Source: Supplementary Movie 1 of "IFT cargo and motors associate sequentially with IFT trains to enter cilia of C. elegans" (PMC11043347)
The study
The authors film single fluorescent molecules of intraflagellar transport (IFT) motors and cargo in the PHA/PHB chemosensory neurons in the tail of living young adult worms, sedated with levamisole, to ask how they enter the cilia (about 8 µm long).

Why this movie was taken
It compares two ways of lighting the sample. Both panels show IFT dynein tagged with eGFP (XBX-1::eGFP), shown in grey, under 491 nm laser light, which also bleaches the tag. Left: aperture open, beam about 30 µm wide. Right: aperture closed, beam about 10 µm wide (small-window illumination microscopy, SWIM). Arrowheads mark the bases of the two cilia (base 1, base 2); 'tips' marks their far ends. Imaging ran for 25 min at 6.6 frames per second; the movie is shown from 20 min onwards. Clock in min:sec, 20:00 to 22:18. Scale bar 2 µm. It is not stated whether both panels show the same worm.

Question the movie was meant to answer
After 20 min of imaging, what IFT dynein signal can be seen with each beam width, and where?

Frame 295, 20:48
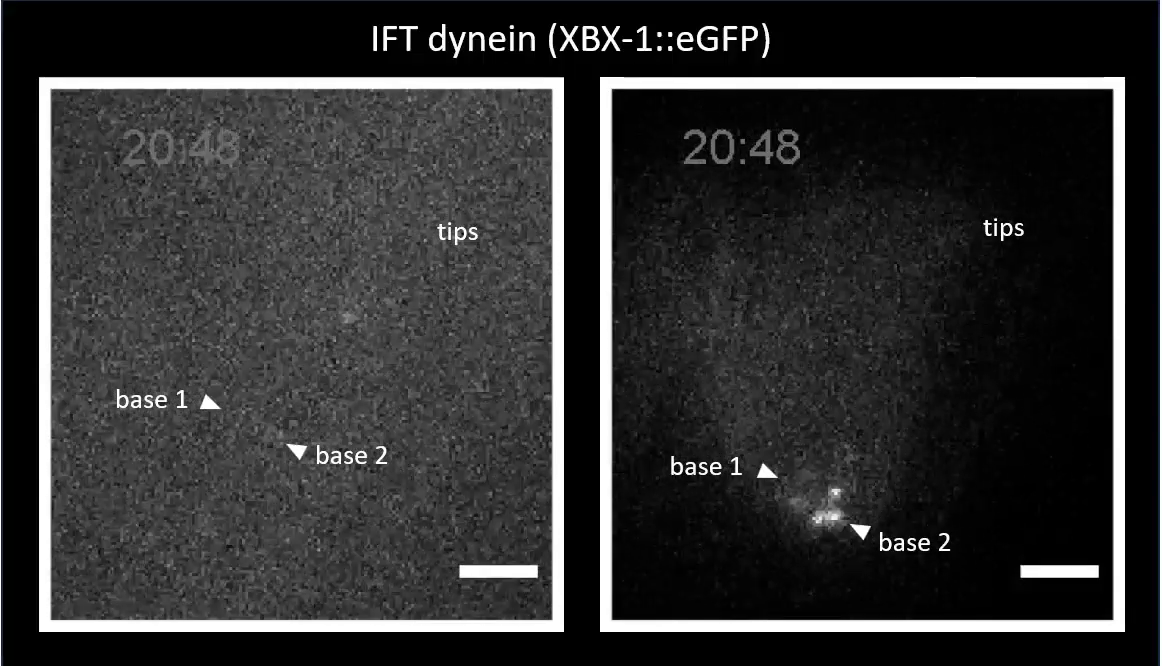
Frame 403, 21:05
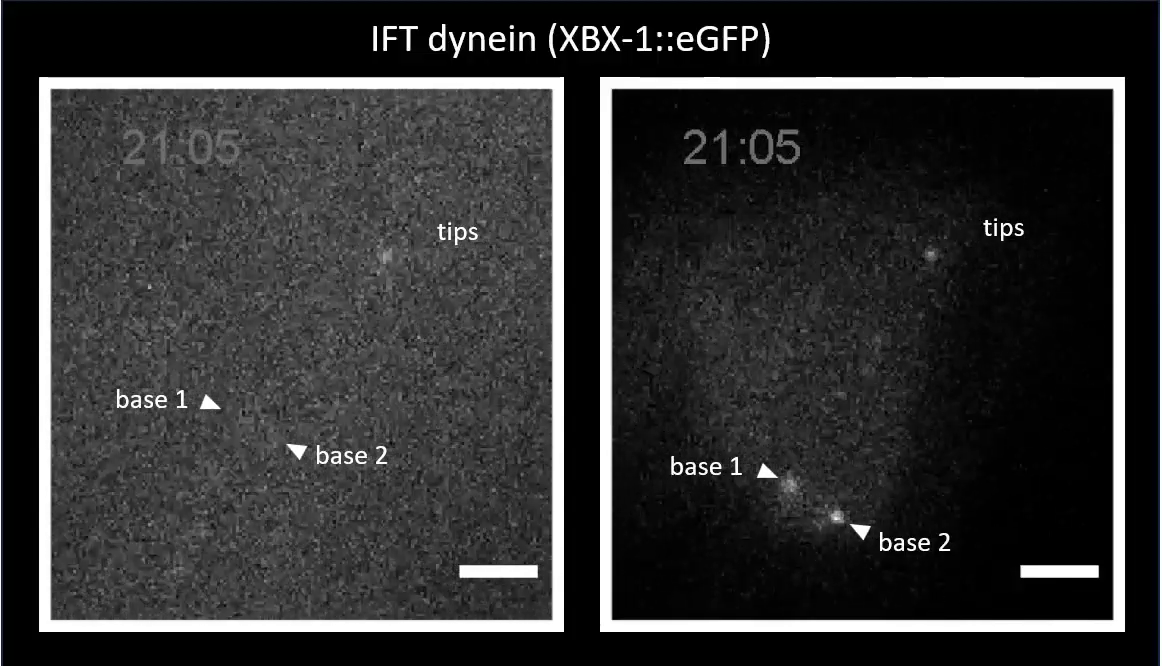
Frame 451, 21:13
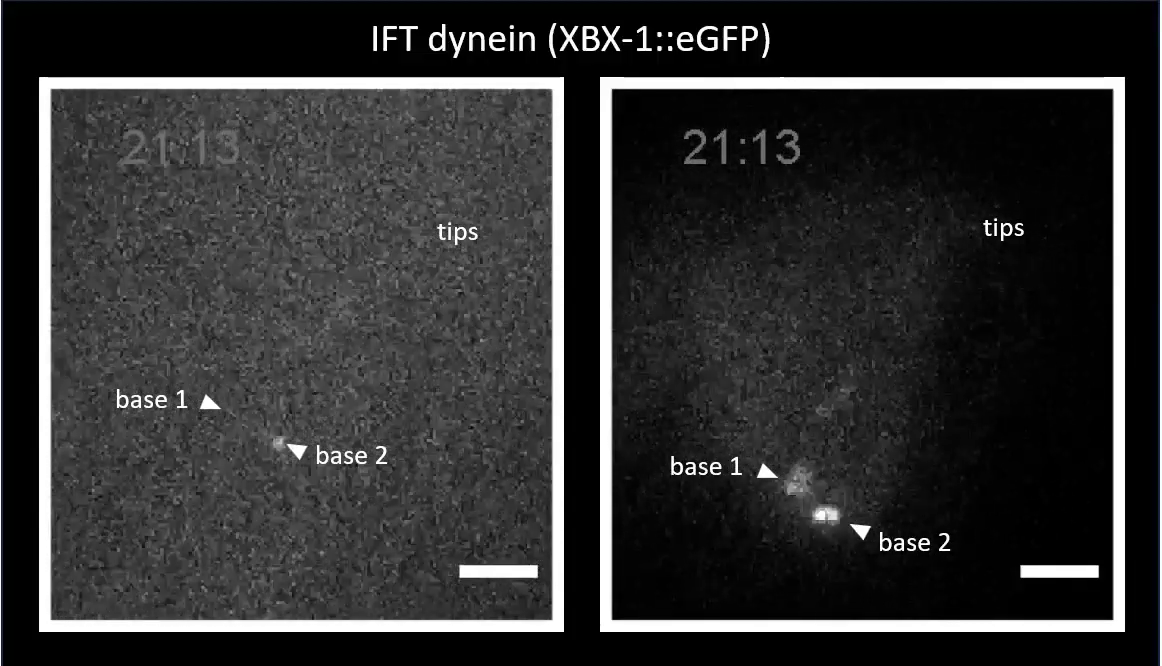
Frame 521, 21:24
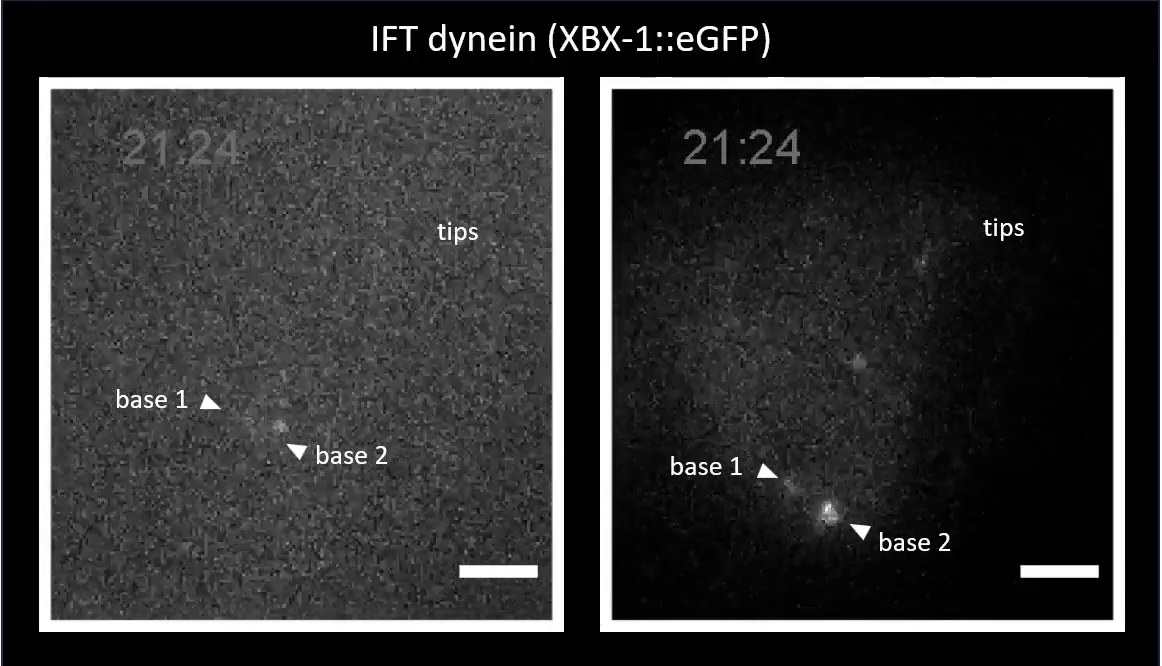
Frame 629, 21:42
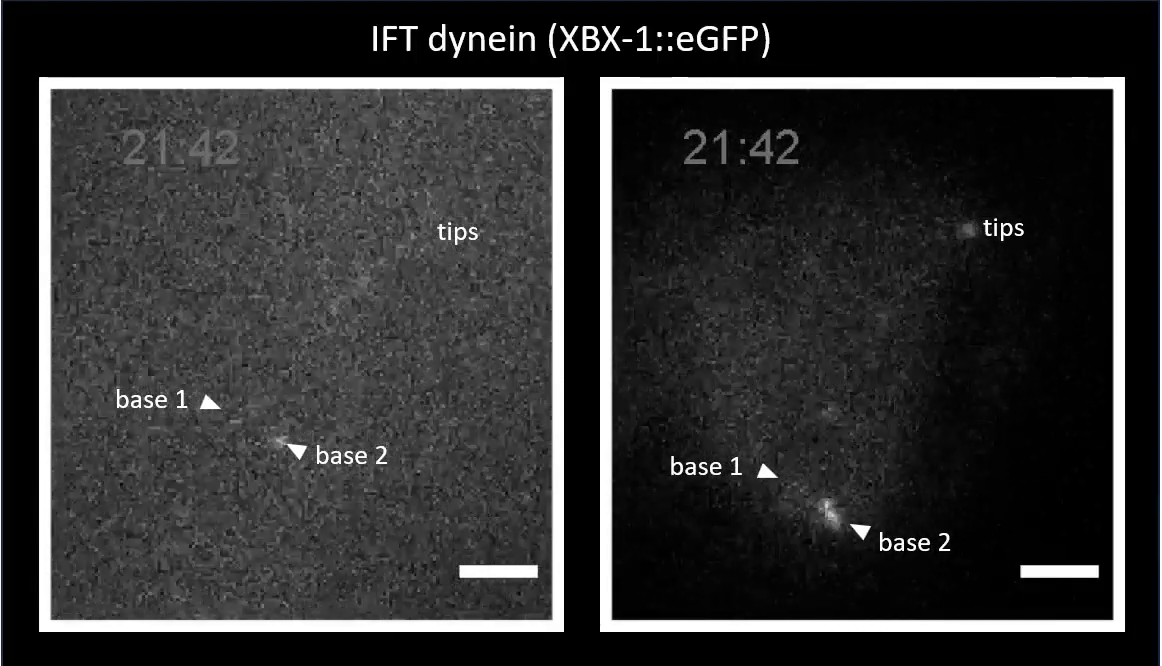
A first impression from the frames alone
Labelled dynein at base 2 repeatedly occupies two side-by-side sites about 0.4 µm apart. Seen: base 2 shows two neighbouring spots, or one laterally elongated spot, in frames 295, 316, 365, 451, 462 and 851. By eye, the two positions relative to the base 1 arrowhead are nearly the same each time, about 0.4 µm apart by the scale bar. The pair lies roughly across the direction in which outgoing dynein first moves. Single spots at other times often sit at one of these positions (frames 171 and 268). The notes read this elongation as queued groups, but a queue should line up along the axis and vary in place. Inference: dynein may be held at fixed docking places, for example opposite edges of the ring of transition fibres seen side-on, or on two assembling trains on different microtubule doublets. Coarse pixels and video compression could exaggerate fixed positions.

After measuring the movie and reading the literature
Paired dynein spots: probably a ring side-on
Transport motors waiting at the start of a worm cilium often show as two spots about 0.4 µm apart, most likely because they wait around a hollow ring seen from the side, a pattern that the paper itself maps and explains.

IFT dynein waits at the start of the cilium before trains carry it in. At base 2 the first reader saw it as two side-by-side spots and proposed two fixed docking places, or trains on different doublets.

What came out against a simple ring comes first. Base 1, with 18 episodes, favours two broad unequal groups and rejects an evenly filled ring. The spacing of pairs cannot decide, since a ring, a uniform band and two sites all give 14-17 px once diffraction hides close pairs. Both kinesin cilia and one kap-1 dynein cilium do not favour the ring. The tests that would settle the substrate (raw data, a transition-fibre marker, other worm rotations) cannot be run here.

What is seen: the pair is real at all six listed times. I resolved 81 decoded frames with a pair, median 0.38 µm apart, though 63 come from two bouts. Spread is across the cilium, not along it, and positions are not one hump (37 episodes, p = 0.003).

What fails is 'two fixed sites'. Six of 37 base 2 episodes sit within 75 nm of the centre, where a ring predicts about eight and tight sites almost none; no simulation of two tight sites matches either base, while base 2 is compatible with a ring. Two broad groups at base 2 are unlikely but not excluded (p = 0.02). Pair positions also differ between bouts, although drift of 2-3 px could explain the smaller shifts. By cilium, the ring is the best of the models compared in 4 of 5 wild-type dynein cilia, some by narrow margins.

The source paper already plots and explains this. Figure 4a-c shows static dynein as two lobes near ±0.2 µm across the base, read as a hollow cylinder seen side-on. Figure 3e shows dynein docking positions spread continuously across the base. Supplementary Figure 2 shows the two bands within a single cilium for kinesin-II, and Supplementary Figure 5 simulates the projection. The same group reports the same profile for the BBSome, and Tetrahymena IFT proteins form nine sites in a ring.

The reader's own alternatives, ring edges or trains on different doublets, are therefore close to the published explanation; that dynein sits on trains or fibres is inferred, not shown here. What remains as new is small: two across-axis positions lit at once in one cilium, sometimes for over 10 s. The paper tracked isolated molecules, but its model of stationary assembling trains predicts this (inference).

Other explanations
1. Unequally used ring, or two broad preferred sectors, about 10%. For: base 1; base 2 edge positions held over f295-379 and f331-421 (about 14 s each). Against: base 2 bootstrap p = 0.02, and ring lowest AIC in 4 of 5 wild-type dynein cilia. An unevenly occupied ring would be a variant of the best explanation and cannot be separated here.

2. Two tight fixed sites, about 2%. Against: no tight-site simulation matches either base, and central episodes exist (6 of 37 and 7 of 18). Drift of 2-3 px cannot be excluded but would not fill the middle.

3. Axial queue of groups, about 1%. Against: spread is across the axis.

4. Compression, pixel grid or saturation, about 2%. For: visible blocks, 16 px phase bias at the bases. Against: no camera-pixel lock; across-axis lobes in other files, scales and orientations. It may sharpen gaps in single frames.

5. Two overlapping cilia at base 2, under 1%. Against: the two cilia are separately visible, one per base.

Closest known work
PMC11043347 (source paper, opened): nearest. Same protein, place and two-lobed cross-axis profile, with the ring explanation; single-cilium version shown for kinesin-II. Left as new: only that two across-axis dynein positions are lit at once in one cilium.

PMC11970479 (opened): same group; BBSome at the base shows two maxima equidistant from the centre, same projection reading. Different protein.

PMC8041816 (opened): Tetrahymena, STORM; IFT proteins at nine docking sites in a ring at the cilium base. Different organism.

PMC5331336: abstract opening only.

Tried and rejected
Two tight sites. Axial queue. Pair spacing as a test of ring v sites: not diagnostic. Drift: registration says none, shaft spots allow up to 2-3 px, so not fully excluded. Camera-pixel locking. Left-right intensity correlation 0.42: uninterpretable because the spots overlap. Movie 3: viewed only. Not possible here: raw data, transition-fibre marker, known worm rotation.

